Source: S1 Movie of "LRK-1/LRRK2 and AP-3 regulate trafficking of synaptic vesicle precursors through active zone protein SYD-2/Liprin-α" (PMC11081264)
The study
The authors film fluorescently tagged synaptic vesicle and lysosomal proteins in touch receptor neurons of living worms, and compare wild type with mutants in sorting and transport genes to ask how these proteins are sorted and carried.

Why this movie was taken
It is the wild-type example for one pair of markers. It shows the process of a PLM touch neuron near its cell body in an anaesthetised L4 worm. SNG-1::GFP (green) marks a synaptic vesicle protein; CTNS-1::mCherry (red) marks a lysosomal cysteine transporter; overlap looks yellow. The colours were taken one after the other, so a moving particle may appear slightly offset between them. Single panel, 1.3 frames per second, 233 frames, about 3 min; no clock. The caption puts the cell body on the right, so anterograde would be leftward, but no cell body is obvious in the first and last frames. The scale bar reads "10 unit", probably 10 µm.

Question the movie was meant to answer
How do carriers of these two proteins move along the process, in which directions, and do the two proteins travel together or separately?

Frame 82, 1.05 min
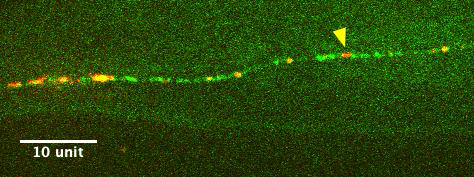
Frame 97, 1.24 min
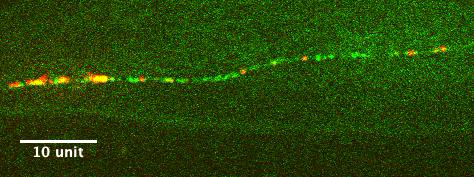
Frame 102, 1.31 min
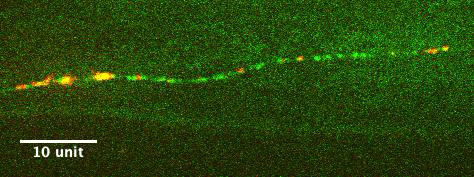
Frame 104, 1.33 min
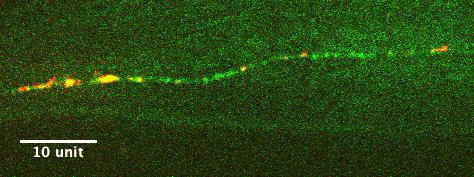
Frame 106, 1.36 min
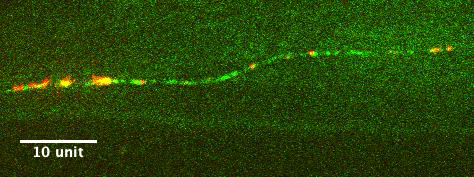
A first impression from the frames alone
One long-lived SNG-1 patch keeps its place in the tissue and is a repeated stopping and meeting site for CTNS-1 carriers. Seen: a bright SNG-1 patch is recognisable at about the same place from roughly 1.0 to 3.0 min. Its small slide distally roughly matches the drift of the large parked compartment, so it appears fixed in the axon. CTNS-1 carriers stop beside or on it at 1.36-1.45, 2.04-2.06 and 3.00 min, and two carriers meet and separate around it at 1.63-1.82 min. The notes treat these as separate events and rate stalling at patches as possible chance; recurrence at one tissue position makes chance less likely. Inference: the site may be a local trap (actin, microtubule ends, an organelle or stuck vesicles) that parks vesicles and gates larger carriers. The same patch identity throughout is probable, not proven.

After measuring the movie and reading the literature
Lysosomal carriers pausing at a fixed vesicle patch
In one living worm neuron, a clump of synaptic vesicle protein stays fixed for over two minutes and lysosomal-protein carriers lingered there on four of seven visits, but this one movie cannot show that they linger there more than chance would give.

What fails first: the key test, whether carriers pause at this patch more than elsewhere, did not come out clearly for the claim. Tests of cause (actin, microtubule ends, photobleaching) cannot be run on this movie.

The patch itself is real. Straightened kymographs show one unbroken SNG-1 line. It slides ~10 px, as do parked compartments elsewhere in the process; with drift removed it holds to about 2 px apart from one jolt. It brightens around frames 45-60, apparently when a piece slides over from a neighbouring cluster, and is the strongest of ten static SNG-1 peaks.

Carriers linger there, but not always. Of seven complete encounters by bright CTNS-1 carriers, four lasted at least eight frames and three were shorter, two of them quick. Only one ended in a net reversal. The reader missed a slow, halting passage at frames 60-79; the stop given at 3.00 min is a carrier still moving when the file ends.

Is that unusual? Median dwell at the patch is matched or exceeded at 1.4-7% of positions, depending on window. But 7-13% of positions match or beat its stop fraction and about 40% its reversal fraction. Randomly relocated pauses give 1.6 within 6 px against 4 observed (P=0.077). A post-hoc window gives P=0.004, yet some window that good arises by chance with P=0.21. Static SNG-1 does not predict pausing overall (P=0.34): x=245 stops three of five encounters with no listed patch, while patch 364 stops almost none. In wild-type RAB-7 movie S2, an apparent excess at one of three patches disappears once any window is allowed (P=0.999). The mutant movies were not usable, because the automatic tracker failed its positive control.

So chance overlap of frequent pauses with a fixed patch is the leading account, with ordinary crowding or a shared track feature a strong second. Dim carriers holding x=325 before or while the patch assembled hint that the site could come first, but that rests on two tracks. Nothing shows gating or exchange.

The paper counts moving traces and reports no pause-site analysis; eight figures viewed do not test it. The nearest opened paper, the crowding review PMC6823667, already states that stationary cargo impedes passing cargo. C. elegans pause sites and lysosome stalls at actin patches are also known. What remains new is the marker pair, in one patch of one worm, without established enrichment.

One caution: compartment layout and SNG-1 direction suggest S1 may be mirrored relative to its caption.

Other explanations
1) CHANCE COINCIDENCE (about 55%). For: the tests above against enrichment; carriers also pause at x~242, 289, 296, 249, 376. Against: median dwell in the top 1.4-7% of positions; nominal P=0.004-0.077.
2) SHARED TRACK FEATURE that precedes the patch (within the 42%). For: dim CTNS-1 tracks hold x=325 at frames 9-18 and 43-54, before or during assembly (2 tracks), and another at 82-87. Against: dim, few; some SNG-1 already lay at ~330-335. Needs microtubule-end or actin imaging: cannot be run.
3) PATCH ITSELF OBSTRUCTS (within the 42%). For: the counted lingering follows assembly. Against: 3 of 7 pass sooner; patch 364 rarely stops carriers; pauses occur without patches.
4) ACTIVE GATE OR EXCHANGE SITE (<3%). For: carriers meet there. Against: one net reversal in 7, unresolved identities, no exchange measured, patch brightness broadly steady. Needs perturbation or photobleaching: cannot be run.
5) ARTEFACT. Drift measured and removed; no near-duplicate consecutive frames (minimum difference 17.6); pauses are read in red alone, so sequential-colour offset cannot make them. Excluded for the patch and main stops.

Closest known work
NEAREST OPENED: PMC6823667, a review stating, from Sood et al. 2018, that stationary cargo and actin-rich regions impede any passing cargo and build up stalls. Same: stationary cargo as a local obstacle irrespective of cargo type. Differs: no CTNS-1/SNG-1 data. Sood 2018 itself was not opened.
PMC7873188 (opened): in C. elegans axons, SV precursors pause at microtubule ends, with a small excess of reversals there; it sets aside sites holding vesicles stalled throughout because a motile vesicle may have paused because of them. Same: fixed pause sites with stalled vesicles. Differs: motor neurons, SV precursors.
PMC6669925 (opened): lysosomes stall at F-actin patches versus shifted masks. Differs: cultured hippocampal dendrites, actin imaged.
PMC9718525 (opened): NPY organelles slow and pause at Synapsin-marked axonal sites in mouse. Differs: dense-core vesicles, synapses.
PMC7478246 (abstract only): SV precursors and lysosomes are distinct in mammalian axons; no pause-site result seen.
LEFT AS NEW: only the marker pair, one patch in one worm, without established enrichment.

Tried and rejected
Automatic tracking broke tracks and recovered 0 or 2 visible stops at x=320, so its nulls were discarded for waypoint-guided ridge tracing, which depends on my waypoints; identities at crossings (frames ~27-31, ~101-111, ~119-142) are arbitrary. The 3.00 min stop was rejected. P=0.004 was not accepted because the window was chosen after seeing the pauses. The S2 excess first seen in a check (6 of 26, P=0.007) contained a double-counted shared path; deduplicated, it does not survive look-elsewhere (P=0.999). Drift and frame duplication rejected. S6 not analysed.

